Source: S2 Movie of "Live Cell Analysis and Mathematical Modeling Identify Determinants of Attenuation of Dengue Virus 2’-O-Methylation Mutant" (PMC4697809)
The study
The authors built a fluorescent dengue virus and human A549 reporter cell lines, and combined live imaging, flow cytometry and mathematical modelling to study virus replication and spread alongside the interferon response in single cells.

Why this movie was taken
It follows A549-Mx1deGFP cells infected with the otherwise wild-type reporter virus DENV-faR at a low dose (MOI 0.1 TCID50/cell). Mx1deGFP is the interferon-stimulated protein Mx1 fused to destabilised GFP, under Mx1's own regulatory sequences; it reports a cell's response to interferon (488 nm channel, apparently shown in yellow here; the caption does not name display colours). faR is a far-red protein made from the viral genome, fused to a capsid fragment with a nuclear localization sequence; it marks infected cells (561 nm channel, apparently red). Single field, two-channel overlay, one image per hour. The printed clock runs from 1 to 73 h post infection (p.i.); the caption says until 72 h. No scale bar is given.

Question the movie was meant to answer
When and in which cells do the virus reporter and the Mx1 reporter appear, and how do the two relate in individual cells over time?

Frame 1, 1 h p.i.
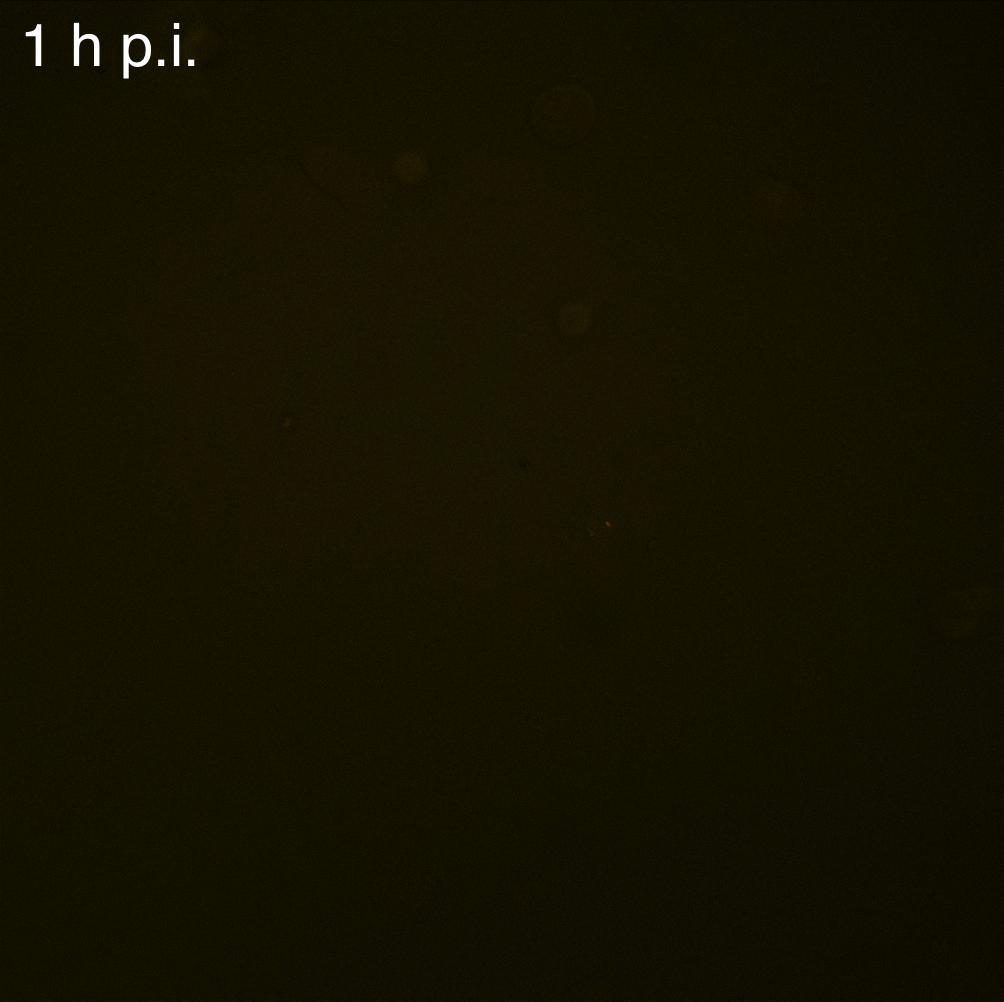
Two players share this culture: a sheet of A549 lung epithelial cells and a dengue virus that should enter only a minority of them at first. From other work, dengue enters by endocytosis, and its positive-strand RNA is translated at the ER and copied inside remodelled ER membranes. RIG-I and MDA5 can sense viral RNA and drive secretion of type I and III interferons, which act on the producing cell and its neighbours through JAK-STAT signalling and switch on genes such as Mx1. Dengue can counter this, partly by promoting STAT2 degradation. Because faR is made from the viral genome, it reports viral translation rather than entry; Mx1deGFP reports response to interferon, not its production, and its destabilised GFP should fade when synthesis stops. The experiment therefore asks which wins, cell by cell: viral replication and spread, or the protective response.

At 1 h p.i. both programmes are silent at this sensitivity. No cell shows nuclear faR or clear Mx1deGFP, as expected before incoming genomes have yielded much protein. Even strongly brightened, the field shows only background and a few faint rounded bodies and specks, probably autofluorescent loose or dying cells and debris. The dark field thus cannot reveal which cells already carry virus, nor outline the monolayer.

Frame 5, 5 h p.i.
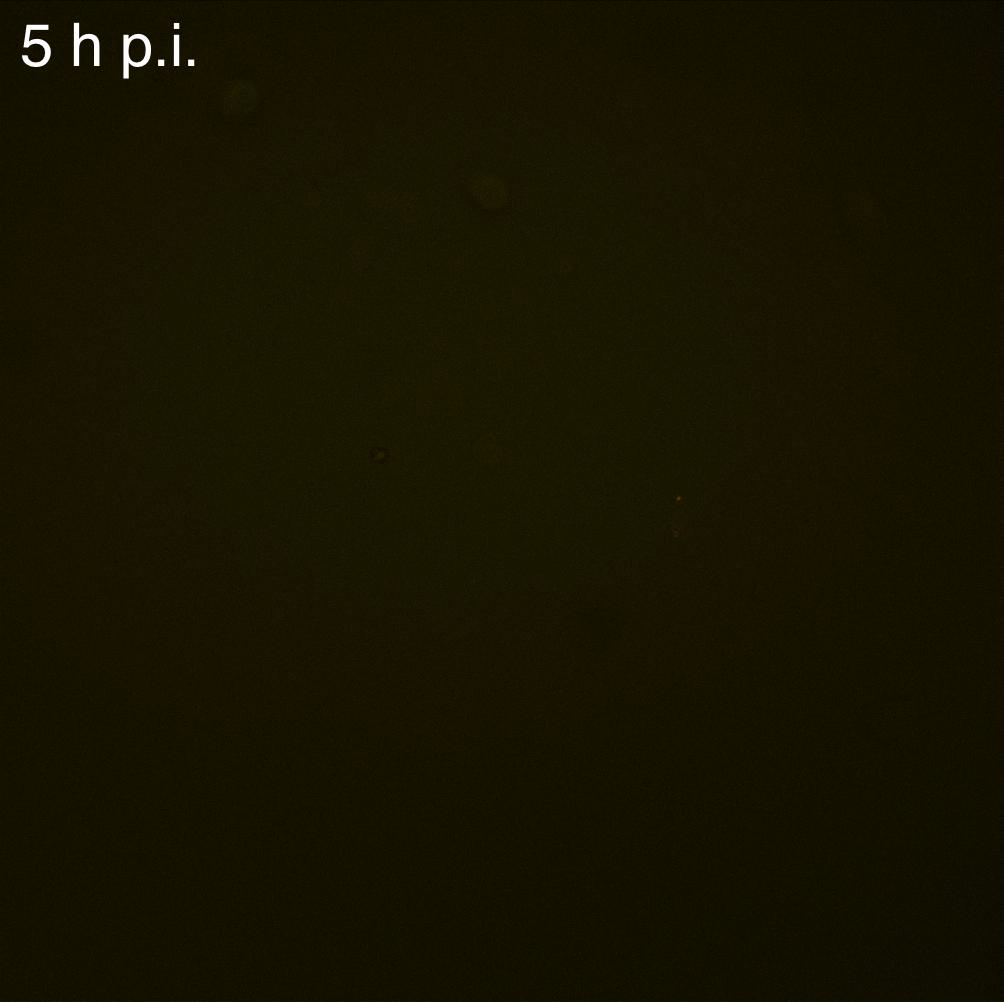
Through 5 h p.i. the infection stays below what either reporter can detect: no nucleus gains faR and no cell gains Mx1deGFP. This fits the early phase of dengue infection known from other work, when entered genomes are being uncoated and first translated and RNA copying is only beginning. Any faR made so far is probably too scarce, or not yet matured, to see. The silent Mx1 reporter also argues against a strong interferon response already running, though it cannot exclude sensing that has just begun. The background rises gradually and smoothly, without cell outlines, so it is not evidence of Mx1 induction.

Several of the faint rounded bodies shift or disappear while two remain distinct, which fits loose cells drifting away or settling and flattening; the frames cannot separate these. A pair of bright specks persists and moves only slightly, so it is probably debris on or inside a cell rather than new faR.

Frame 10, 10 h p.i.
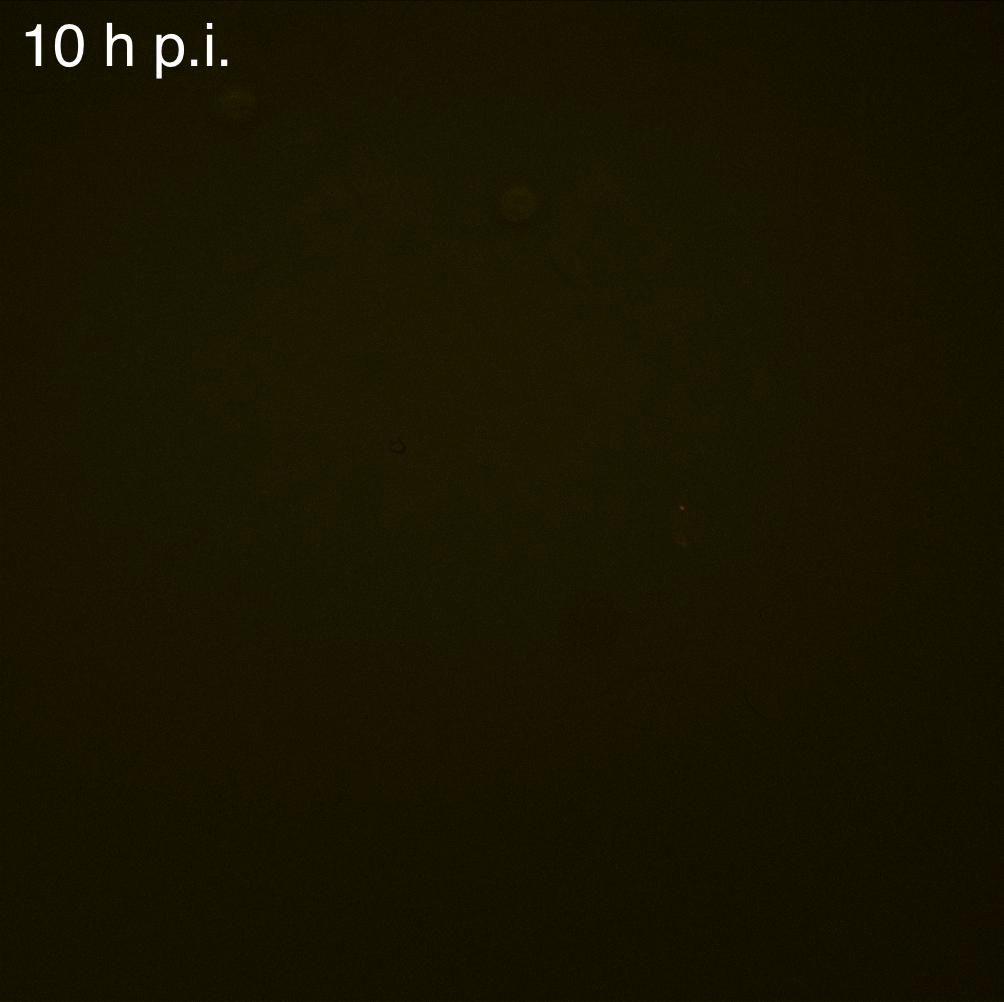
Infection remains in its hidden phase through 10 h p.i.: no cell shows nuclear faR or distinct Mx1deGFP. From other work, dengue RNA copying is usually under way by now, but substantial release of new virus comes later. The first infected cells are therefore probably building replication membranes and viral protein while faR is still too scarce or immature to detect, and there has probably been little second-round spread. The silent Mx1 reporter gives no sign of a strong interferon response, though RNA sensing or early interferon secretion could precede visible Mx1deGFP by hours.

Faint, uneven patches become slightly more noticeable among the cells late in the interval, but they lack nuclear outlines and barely exceed background, so they are not evidence of either reporter switching on. The two rounded bodies stay almost in place, suggesting loosely attached cells rather than freely drifting ones; the paired specks also persist without growing into a nuclear signal, supporting debris.

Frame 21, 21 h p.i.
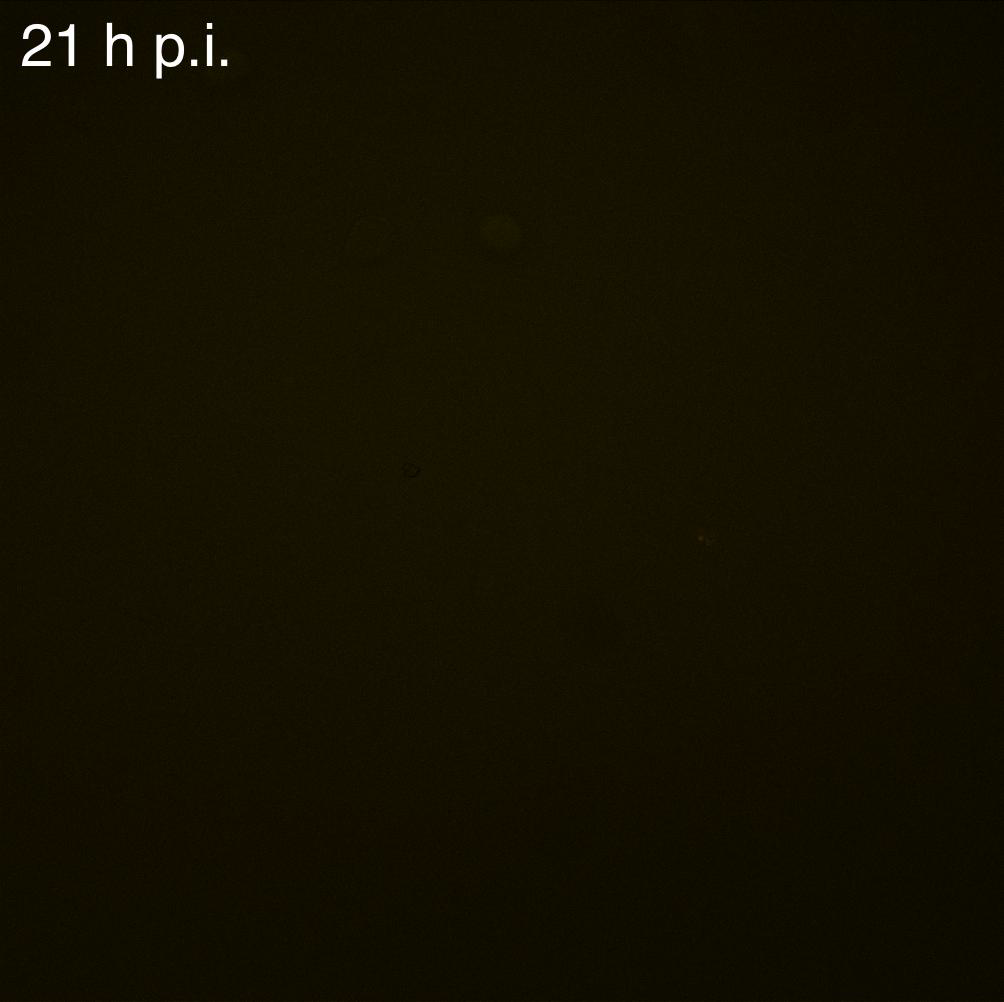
Infection stays hidden through 21 h p.i.: no nucleus shows faR and no cell in the sheet shows distinct Mx1deGFP. In other dengue studies, new virions start to leave cells at around this age, so the few cells infected first are probably well into RNA copying and some may already be releasing virus. Detectable faR lags because the protein must be translated, mature and accumulate in the nucleus; it is also possible that few cells in this field took up virus at the low dose. Mx1 lags further, since interferon must first be made, secreted and sensed, and dengue's concealment of its RNA within ER membranes may delay that.

The uneven patches noted at 10 h have not developed into cells and the background is now lower, which supports reading them as background. The persistent rounded cell varies in brightness without a sustained rise, so it is probably autofluorescent rather than responding to interferon. The specks draw closer together without filling a nucleus, consistent with debris carried on or in a moving cell.

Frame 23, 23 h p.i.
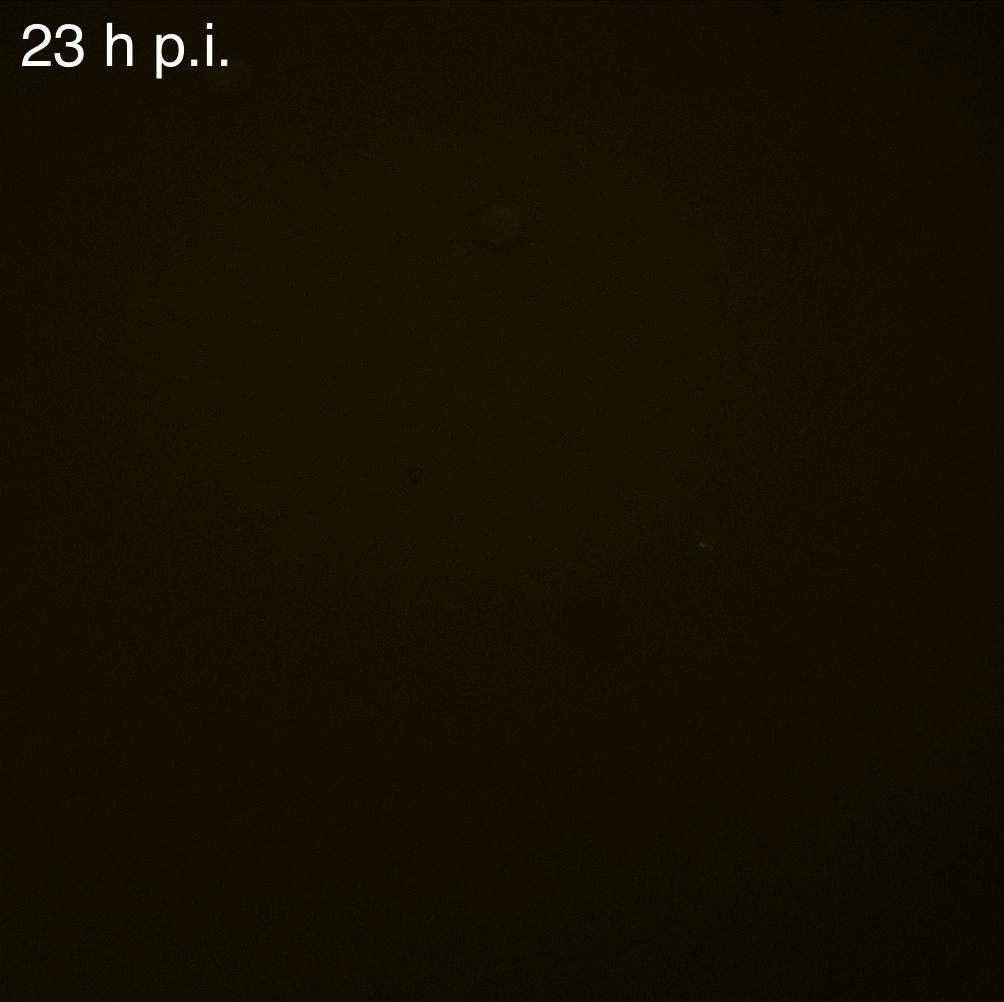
The cell sheet probably keeps dividing while infection stays below detection. An oval rounded cell at 21 h is replaced at the same spot by two touching round bodies at 22 h, and neither is distinct by 23 h. That sequence fits mitotic rounding, cytokinesis and daughters flattening back into the sheet, although two loose cells meeting and drifting away would look similar at one image per hour. Other faint rounded cells come and go just as quickly. Some of the transient rounded bodies I called loose or dying earlier may therefore have been dividing cells.

No nucleus shows faR and no cell shows sustained Mx1deGFP. The brightest rounded cell dims at 22 h and recovers by 23 h, so it gives no evidence of an interferon response. The specks remain compact, and the slightly stronger red-channel signal around them at 23 h is too small and too close to flicker to count as nuclear faR. Viral RNA copying is probably proceeding unseen.

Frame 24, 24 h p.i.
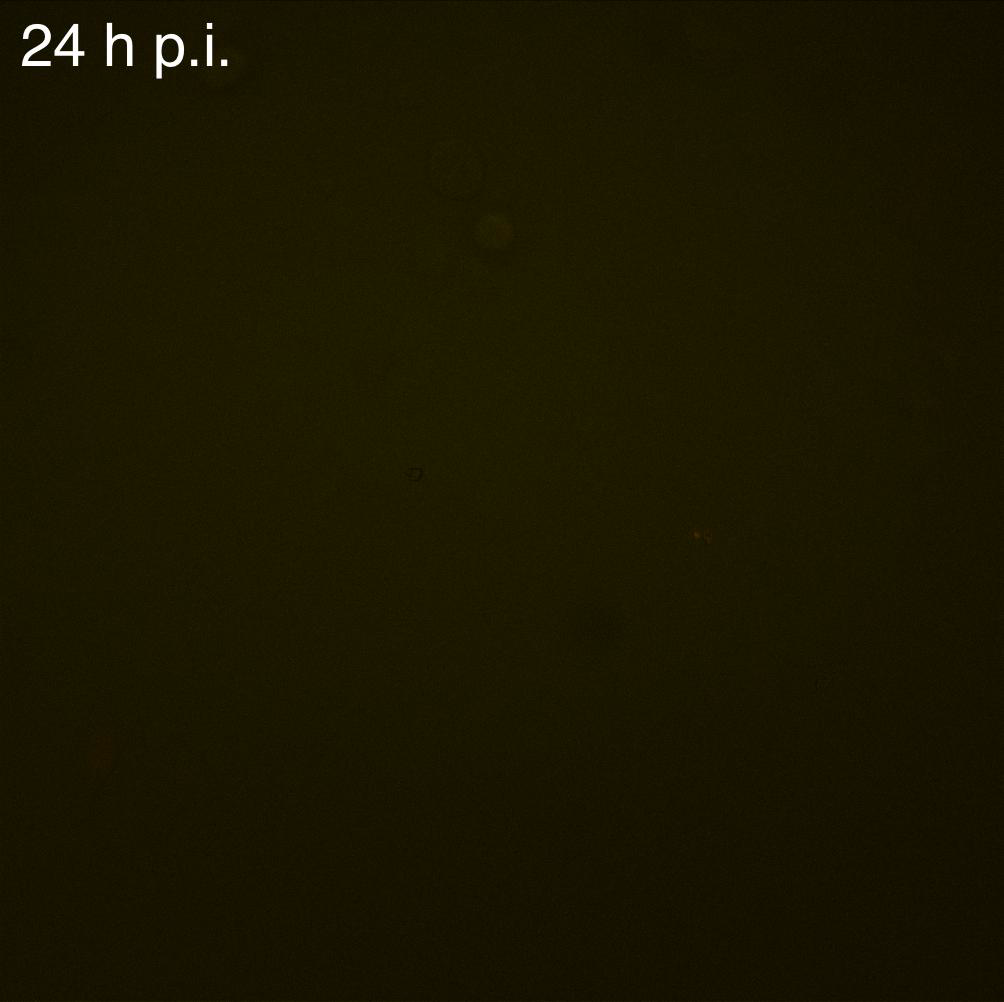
The first sign of viral protein may be emerging at 24 h p.i. One cell, well away from the rounded cells and specks, carries a weak red-channel patch of about nuclear size, barely above detection. It could be faR starting to accumulate, since a day is a plausible time for dengue protein to build up, but a single faint image cannot establish it and autofluorescence would look similar. The signal around the paired specks at 23 h has not grown into a nucleus, which further supports debris.

No cell has switched on distinct Mx1deGFP. The whole field brightens abruptly in both channels between 23 and 24 h, undoing a drop at 21-23 h without picking out cells, so it is an imaging change and not a shared response to secreted interferon. The persistent rounded cell stays in place with unchanged contrast, while a faint round outline appears nearby, perhaps another cell rounding up to divide or lying loosely on the sheet.

Near-silence after a full day fits a low dose. Any interferon made so far has not produced visible Mx1.

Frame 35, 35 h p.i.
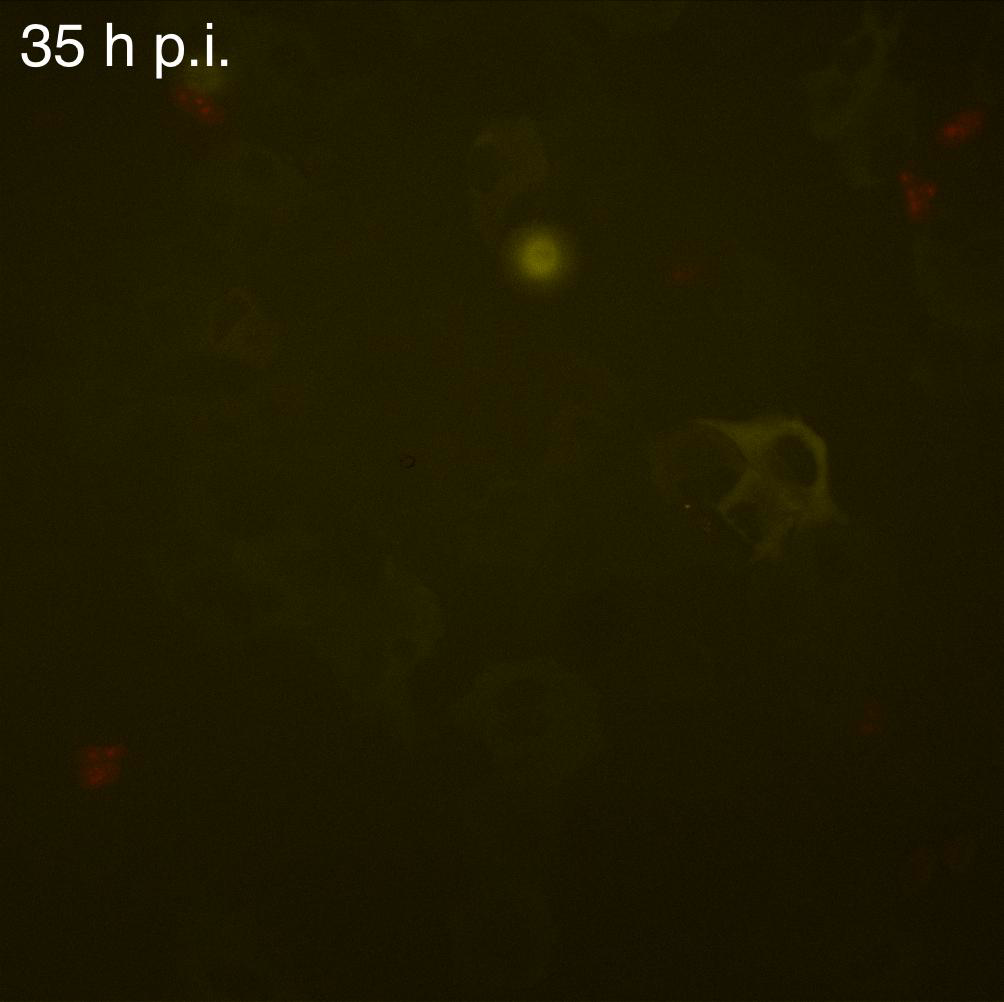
Both programmes have now broken through, largely in different cells. Virus reporter comes first: the weak patch noted at 24 h recurs from 26 h and grows into clear nuclear faR by 28 h. Two neighbouring nuclei elsewhere join at 27 and 28 h, and a nucleus at a third site by 30 h; all strengthen to 35 h. Three widely separated sites fit independent founder infections. The first site holds two touching nuclei, so it and the neighbouring pair could each be sister cells or local spread. The faR is clumped, perhaps because its capsid fragment favours nucleoli, where dengue capsid accumulates in other work [PMC7260208].

Mx1deGFP follows: a small group of touching cells is faint at 31 h and bright by 35 h, filling cytoplasm around dark nuclei, where Mx1 belongs in human cells. Weaker cytoplasmic signal outlines scattered cells from about 33 h. The bright group lacks evident nuclear faR, and the strongest faR cells lack clear Mx1, although a rounded Mx1-positive cell lies against one faR nucleus from 32 h. This is consistent with paracrine interferon acting on bystanders while virus blunts signalling in its hosts; infection below detection remains possible.

The rounded cell I called autofluorescent brightens steadily after 31 h; if it is the same cell, it may be responding to interferon or dying.

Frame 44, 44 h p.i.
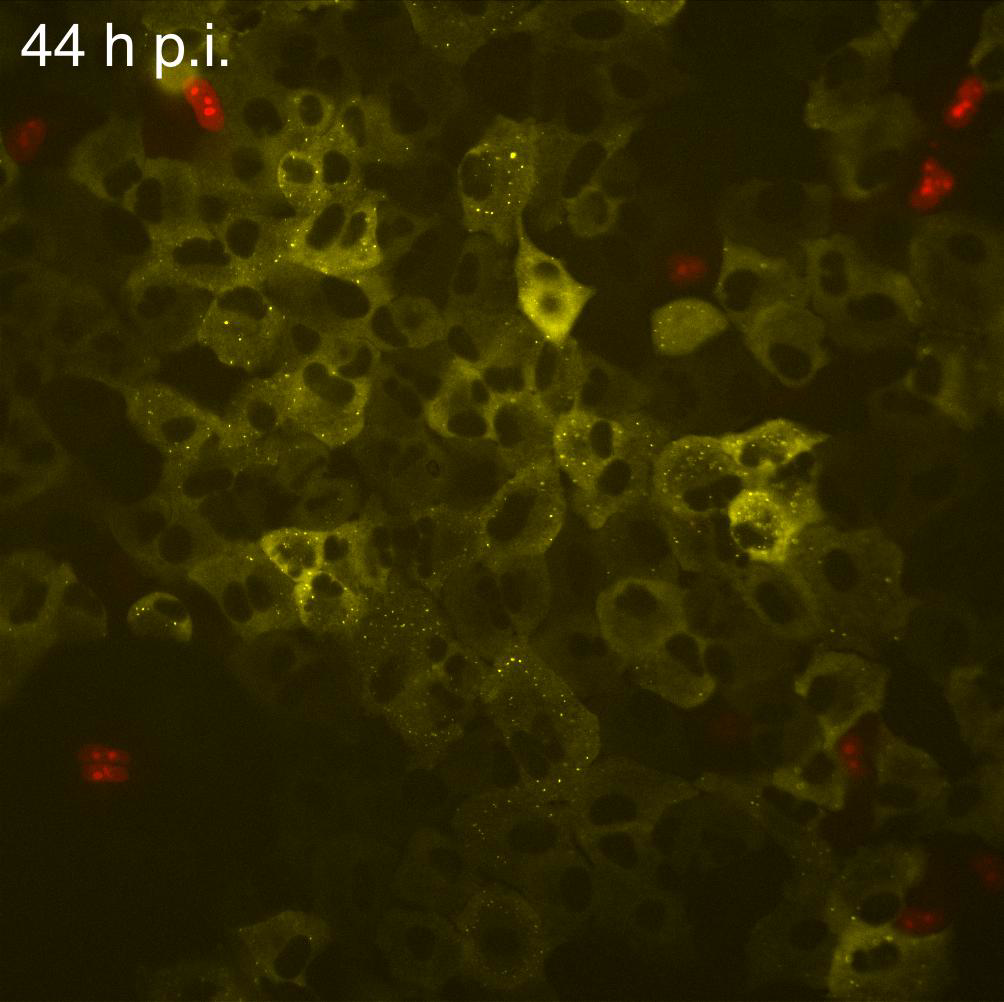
Secreted interferon has now probably reached most of the sheet. Mx1deGFP rises faintly in scattered cells at 37-39 h, then strongly in many by 44 h, and cells near infected ones do not switch on sooner than distant ones. That fits a diffusing signal read with different delays and strengths by individual cells. Because the GFP is destabilised, sustained brightness implies continuing synthesis. Cytoplasmic puncta appear in the first responders at 37-38 h and multiply across the sheet from 39 h, probably Mx1 assemblies: interferon-induced human MxA forms cytoplasmic condensates in A549 cells in other work [PMC9655878].

Virus reporter also strengthens in the first infected nuclei, and more faR-positive nuclei appear, either slow founders or second-round infections. These cells still lack clear Mx1 even beside responding neighbours, which strengthens the case for virus-blocked signalling, although general suppression of host protein synthesis could contribute.

The bright rounded cell settles and spreads from 39 h while staying Mx1-bright, so my autofluorescent or dying reading was probably wrong: it looks alive and responding. A cell in the brightest responding group rounds at 36 h and appears as two cells by 37 h, and another Mx1-positive cell rounds and loses its dark nucleus between 43 and 44 h, both suggesting mitosis.

